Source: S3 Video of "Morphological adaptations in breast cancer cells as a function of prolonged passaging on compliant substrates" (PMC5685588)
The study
The authors culture human breast cancer cell lines on collagen I-coated polyacrylamide gels of different stiffness, or on standard tissue culture plastic, for 9 days. They ask whether prolonged culture on a gel alters cell attachment, proliferation, shape and behaviour after re-seeding.

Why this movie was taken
It is one of a set comparing cells with different culture histories, filmed immediately after seeding. Here MDA-MB-231 cells were kept for three passages (9 days) on a stiff 103 kPa gel, harvested with trypsin and seeded onto a new collagen-coated 103 kPa gel. It is a single panel of label-free transmitted light (the methods say brightfield), 20X objective, with no fluorescent markers; grey levels show only optical contrast. Images were acquired every 15 s for 5 h; this file has 27 frames, so it is probably subsampled, and the interval between frames is not stated. No clock or scale bar is visible in the frames seen.

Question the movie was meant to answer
What happens to the shape and area of the cells over time after seeding on this gel, if anything, and when?

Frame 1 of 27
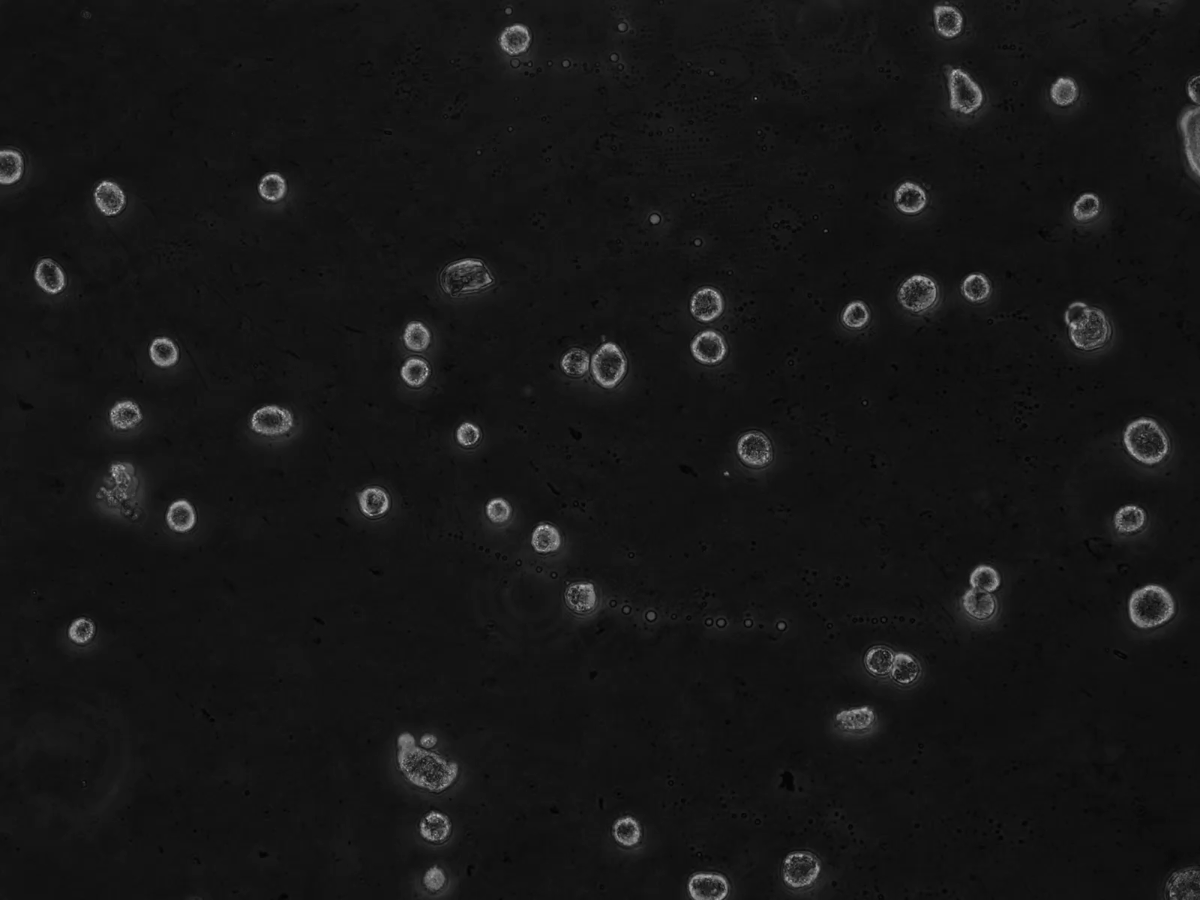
These are MDA-MB-231 cells, a mesenchymal-like human breast cancer line, just released by trypsin from a stiff gel and settling on a fresh one of the same stiffness. In suspension, cortical actomyosin tension pulls a cell into a sphere. As is known from other adherent cells, when collagen-binding integrins (mainly α1β1 and α2β1) engage the coating, they cluster into adhesions linked to actin; Arp2/3-driven polymerisation then pushes thin lamellae outward, and a stiff substrate that resists myosin pulling lets those adhesions strengthen. The experiment asks whether and when these cells flatten and change shape, given their nine days on 103 kPa.

At this point nearly all the cells are still unspread: they are compact, round to oval, with bright refractile rims that indicate thick bodies, and no broad lamellae are evident. Most sit singly, with a few touching pairs that could be incompletely separated or chance neighbours. Cell size already varies severalfold in projected area before any spreading. A few are tapered or angular, perhaps beginning to attach. One large cell toward the right carries a smooth, clear dome, probably a bleb where the membrane has lifted off the cortex. Another large, irregular body carries rounded protrusions, either blebs or small attached cells. A ragged granular mass on the left could be a blebbing cell, a damaged one or debris. The frame alone cannot show which cells have adhered.

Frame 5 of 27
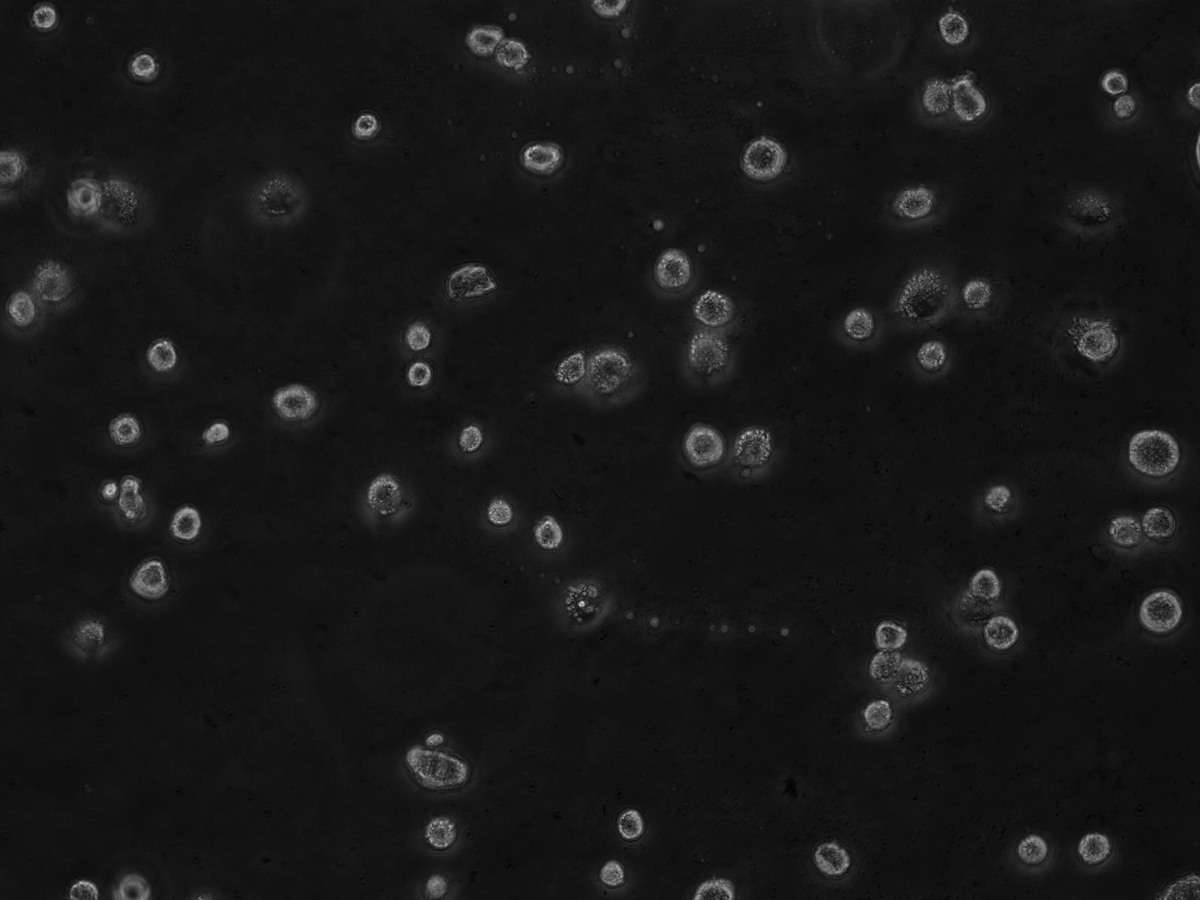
The first cells are adhering and flattening, each on its own schedule. Several that began as compact spheres with bright rims have lost the rim and widened into low, granular bodies with faint surrounding skirts, while immediate neighbours stay round. The focus drifts slightly off the gel, but this contrast between neighbours shows that the drift is not the cause. The fade fits thinner cells bending light less, with granules, probably vesicles and organelles, becoming visible as the cytoplasm thins. One large cell was already losing its rim by frame 2 and kept widening. The large cell that carried a clear dome pulls it in by frame 2 and puts out a thin skirt from frame 3, so blebbing can give way to lamella formation within two frames. Some small cells spread too, so starting size alone does not set the timing.

New round cells also keep arriving from suspension, so different landing times explain part of the asynchrony. Yet many cells present from the start remain spherical, suggesting variable integrin engagement or recovery from trypsin. The spread cells are mostly broad and roughly isotropic. The ragged granular mass on the left gathers itself into a compact, lobed body, so it is probably a blebbing cell, not debris. The irregular body keeps its small round companion, while its bulging end shortens and broadens.

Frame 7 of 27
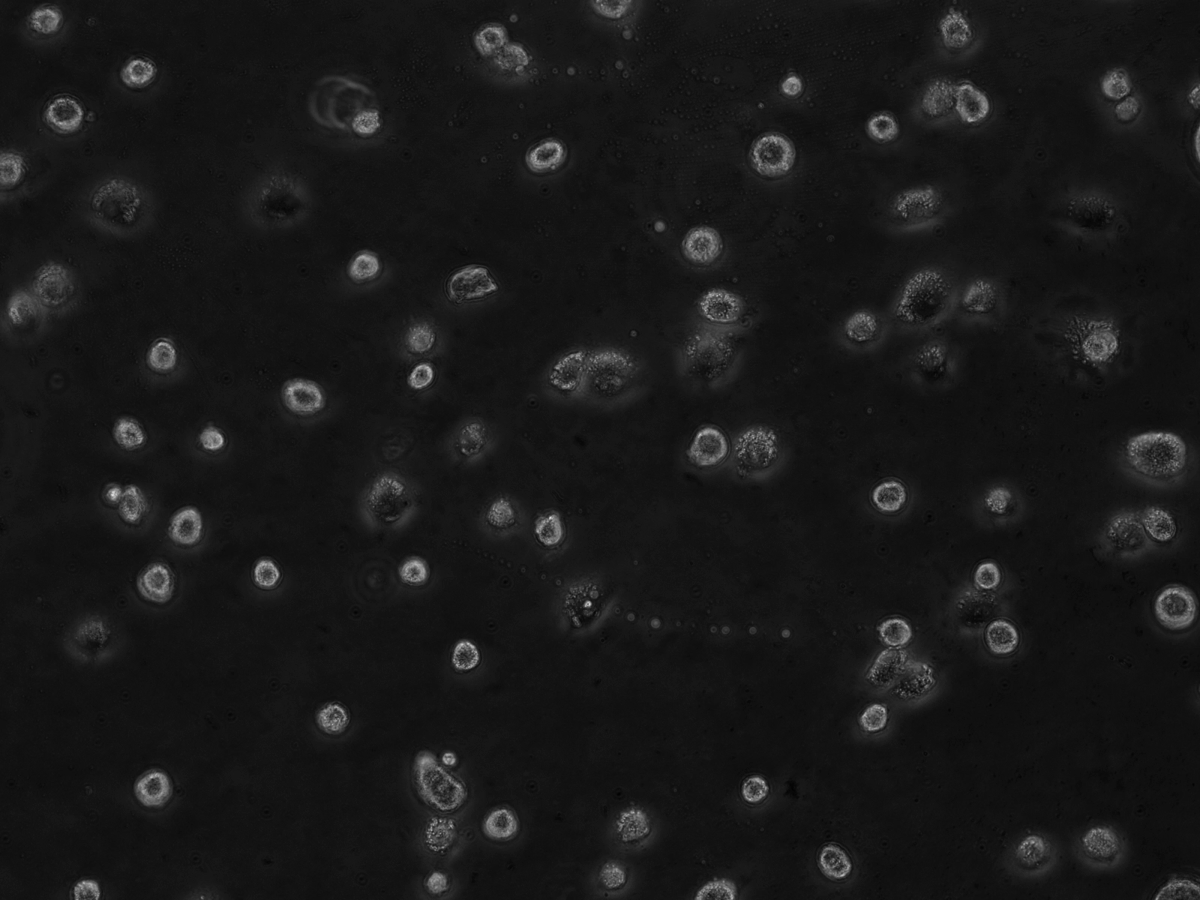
The spreading population is growing, and the early spreaders are getting thinner while their neighbours are still landing. A small cell near the first wide spreaders goes from a bright-rimmed sphere to a dim granular disc within two frames. Several other round cells also lose their rims, and the earliest spreaders darken centrally as their bodies flatten. This fits integrin adhesions resisting cortical tension while actin polymerisation extends the margin. Some outlines are becoming oval or uneven. The large cell that earlier retracted its bleb now has an irregular skirt filled with granules around a bright thick centre; only one body was here before the skirt appeared, so the centre is probably its own nuclear region, with the margin spreading well before the middle sinks. No clear front and rear have formed.

About a dozen new round cells have settled in previously empty areas, so average cell area would understate spreading by established cells. One round cell shifts sideways without flattening, suggesting weak or no anchorage. The large irregular body turns and bulges at one end but has not spread; this could be blebbing or loose attachment.

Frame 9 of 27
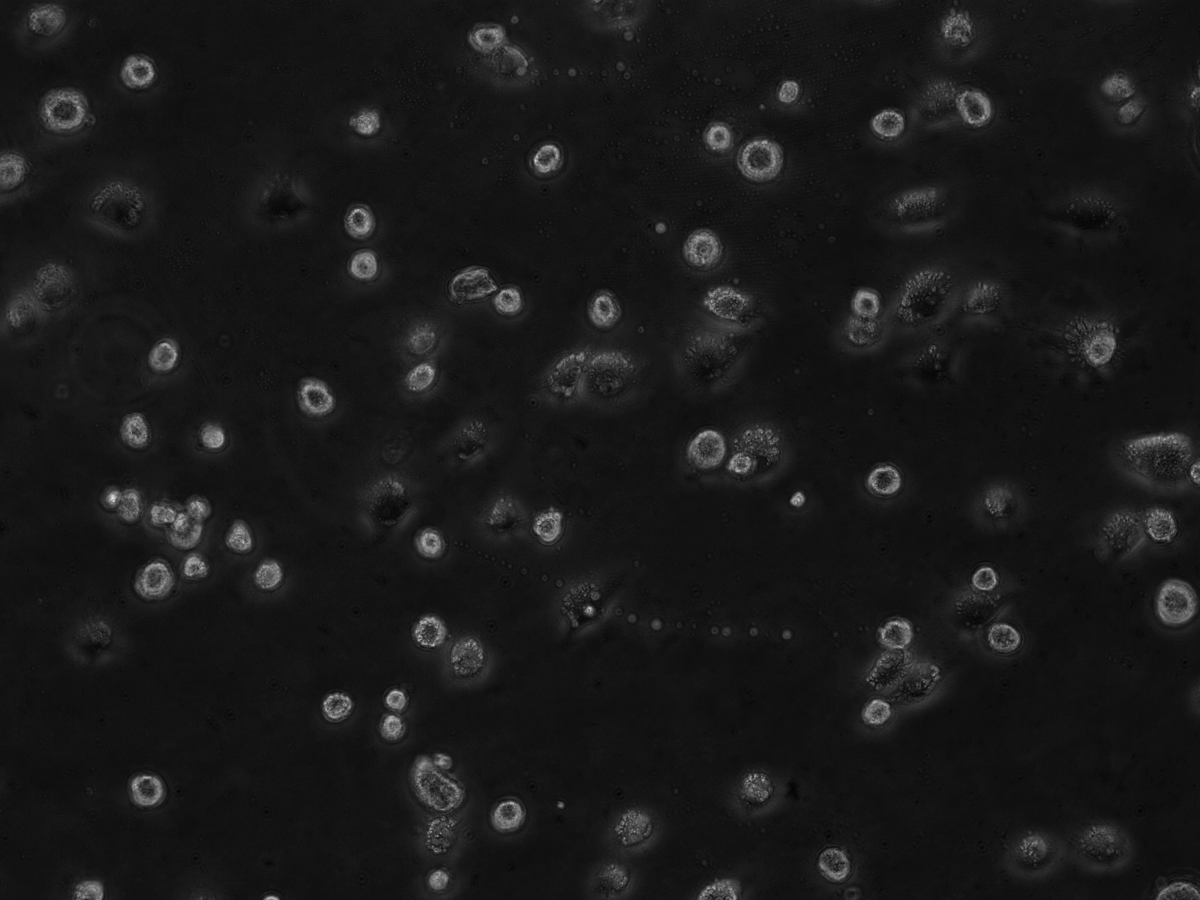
Spreading is passing from the first adherers to a second group, while some early spreaders start to lose their circular outlines. A round cell in the lower centre loses its bright rim and becomes a wider granular disc with a skirt, while a newly landed neighbour stays compact. The lower cell of a touching pair near the upper edge also flattens beside a partner that remains round. Such local differences fit adhesion and actin-driven spreading beginning cell by cell.

Several flattened cells now look angular or tapered, probably because some margins adhere or protrude more strongly than others. Granules crowd toward the same side in several of them, so oblique optics may contribute, and this is not yet evidence of polarity.

Cells are still landing: out-of-focus rings come and go, and new round cells appear in empty spots, on or beside spread cells, and in a clump around one resident cell. Clumping here reflects arrival rather than division. The large irregular body remains unspread.

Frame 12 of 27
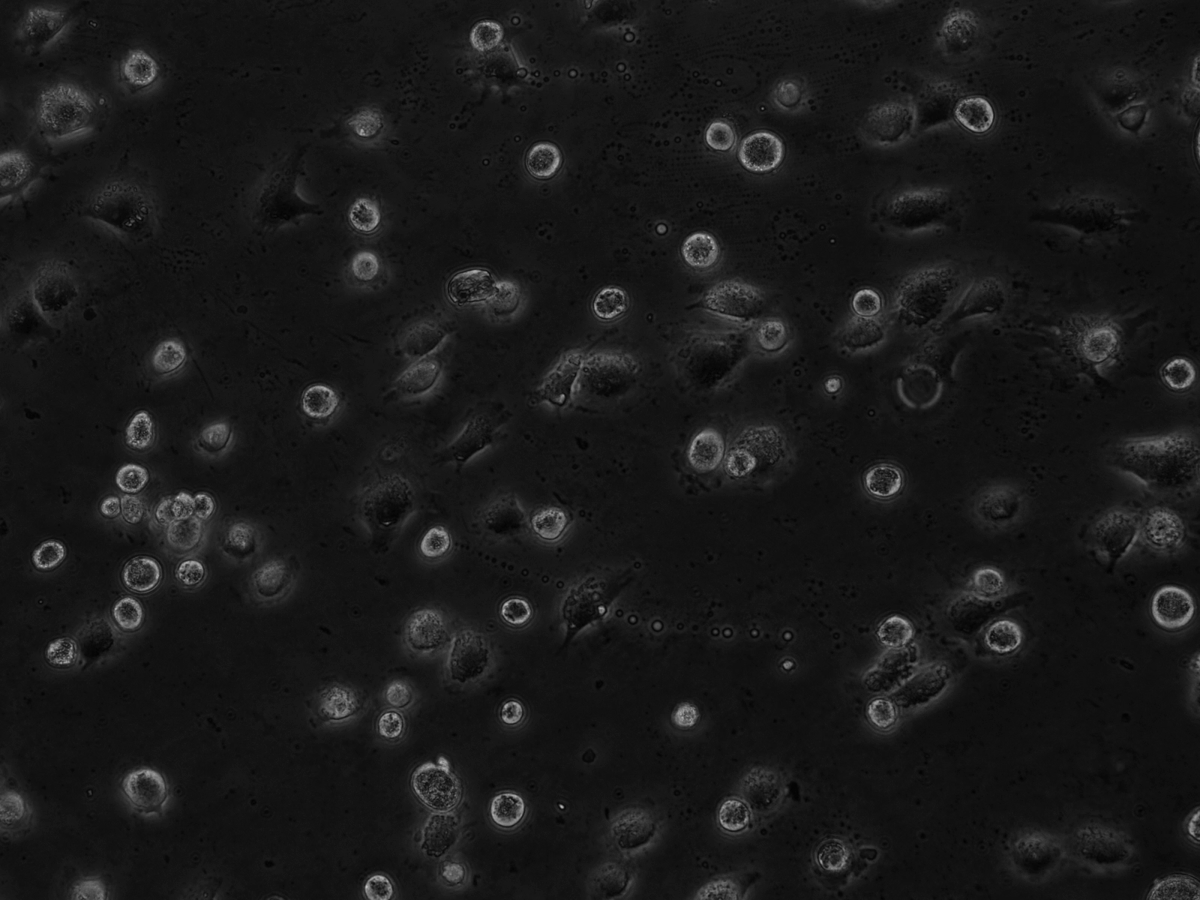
The early spreaders are moving from isotropic flattening to asymmetric shapes, while a later group is only starting to spread. A flat cell in the upper left becomes angular and draws out pointed corners with concave edges between them. Others have tapered ends or several spiky processes, and a few are becoming spindle-like. Concave edges between corners suggest strong adhesions at the tips with contractile actomyosin pulling the margin inward, which a stiff gel would support. The focal plane moves closer to the gel early in this interval, so some thin margins may have existed before, but the shapes keep changing afterwards.

Left of centre, one round cell widens into an oval disc, and its neighbour follows about two frames later. A large sphere below them grows only a small basal protrusion, probably its first lamella.

Two blurred bodies come into focus as round cells within a frame, directly showing landing. The large irregular body becomes rounder, keeping a small bleb, so it still looks weakly attached.

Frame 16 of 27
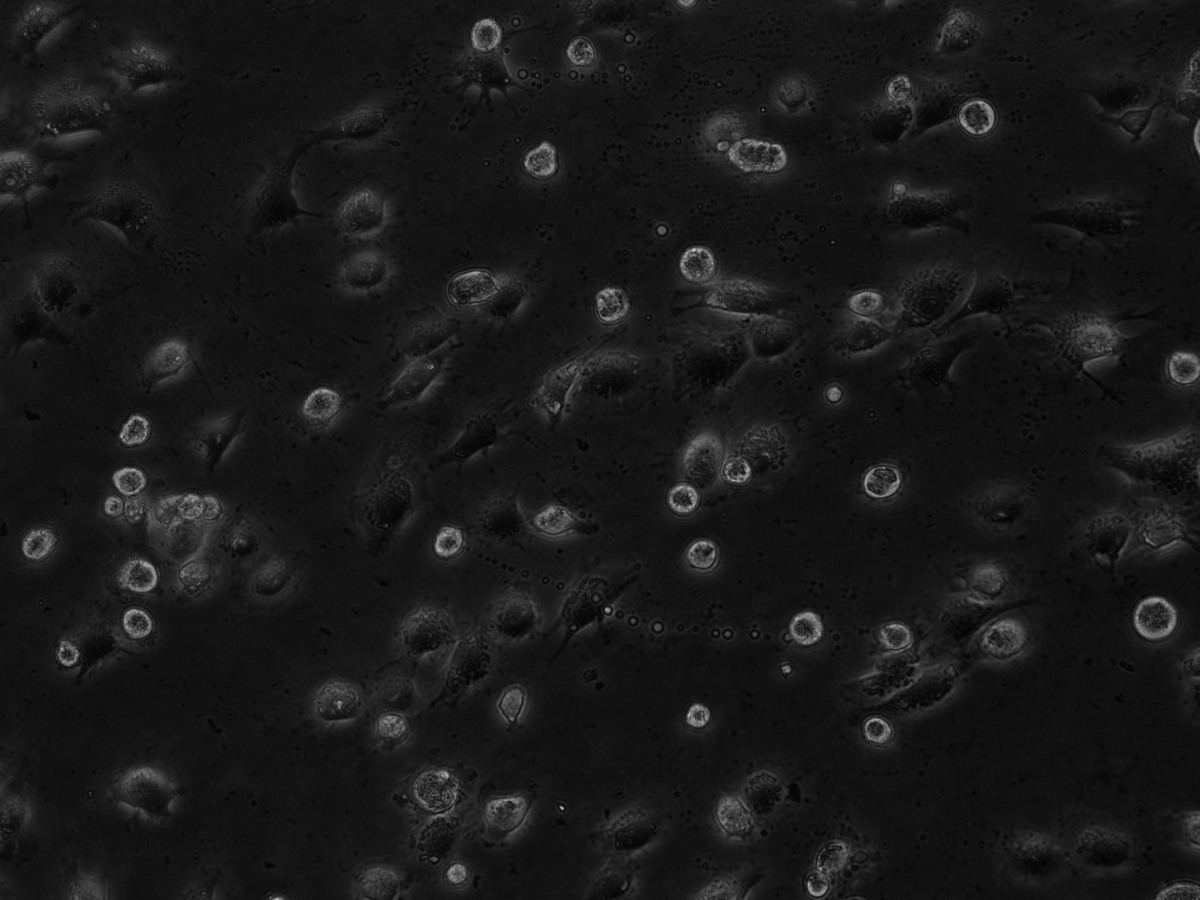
The later group is now committing to adhesion, and the earlier cells are elongating. Two neighbouring round cells in the upper left lose their rims and widen together, while a lower-centre sphere becomes a granular disc within about a frame, then thins more gradually. This suggests slow, variable initiation followed by rapid spreading once adhesions hold.

Some cells skip an obvious disc stage. One sphere becomes polygonal, then teardrop-shaped, and another draws out a pointed process while its body stays thick, probably because adhesion is localised to a few sites. Early spreaders become more spindle-like, and an elongated cell in the upper left now appears to touch its flat neighbour through a long, thin extension.

The large body that seemed weakly attached now has a faint irregular skirt, which suggests it is starting to spread. One large sphere in the upper centre, still unspread, elongates and becomes lobed late in the interval; this may be early division or blebbing, and two daughters are not yet distinct. New round cells continue to land.

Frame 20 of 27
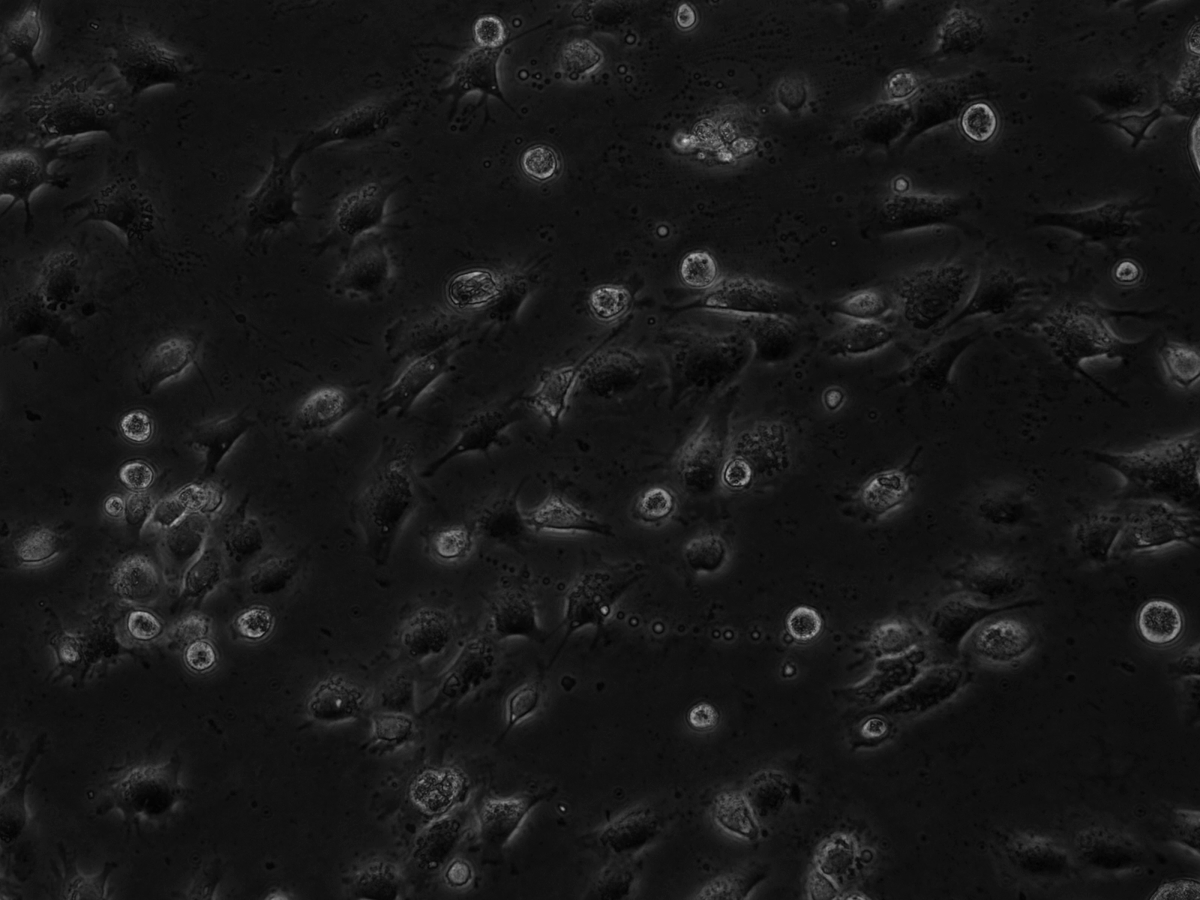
Many attached cells now have asymmetric shapes, and much of the round reserve is adhering. A lower-centre sphere loses its rim, then thins into a dark granular disc, again a quick onset followed by slower flattening. Another round cell right of centre instead pushes out opposing pointed processes while its body stays thick. The two upper-left neighbours that had widened together turn angular, and an oval cell at the centre draws out a long taper. Uneven adhesion, with actomyosin pulling in the margins between anchored tips, probably drives these shapes.

The lobed upper-centre cell deforms violently: it throws out a large end bulge at frame 17, has three main lobes at frame 18, and is a cluster of separate-looking bodies by frames 19 and 20, beside and over a neighbour that had already flattened. Apoptotic blebbing is possible. So is abnormal division, since dividing cells also bleb at their poles, and unequal pressure between the two halves can make cytokinesis fail (PMC8065111). No DNA or death marker separates these.

New round cells settle beside the left-hand clump, whose members begin to flatten into distinct outlines. Among them a pair lands together at frames 17 to 18; by frame 20 one partner has flattened while the other is still round. Several long-resident spheres also remain unspread, so time since landing alone cannot explain the spread in timing.

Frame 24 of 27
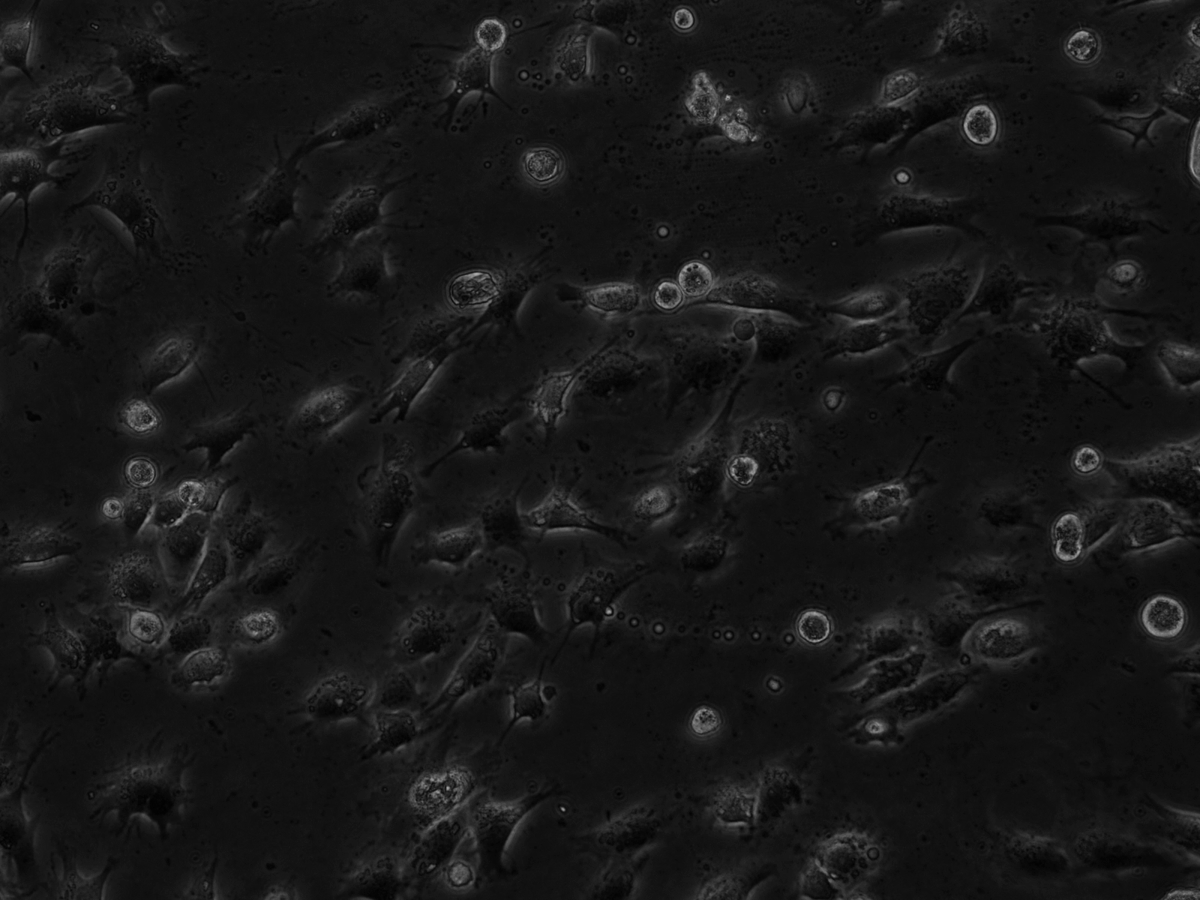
Late adhesion is converting many of the remaining round cells, and some reach an elongated shape very quickly. A sphere left of the central chain of spread cells still has a thick, rounded body at frame 21, but thin processes already reach out on opposite sides; by frame 22 it is a low spindle with tapered ends. This suggests that once adhesions hold at opposite sites, actin protrusion and myosin tension can draw the body out without a lasting disc stage. By contrast, the still-round partner of the pair that landed together at the base of the left-hand clump now widens into a granular oval, about three frames after its sister position flattened. The thick two-process cell right of centre flattens at its margins while keeping its long process.

Established cells change less, mostly refining corners and thin extensions, so the population's shape change now comes mainly from latecomers. New round cells still land, including a two-lobed body that arrives with its waist already formed, probably a doublet or a cell in late division. Several old spheres remain unspread.

The upper-centre blebbing cell gathers into two thick lobed bodies of unequal size by frame 21, with small granular fragments between them, and both keep reshaping. Two lasting bodies keep abnormal division in play, but apoptotic fragmentation would also leave fragments, so it remains unsettled.

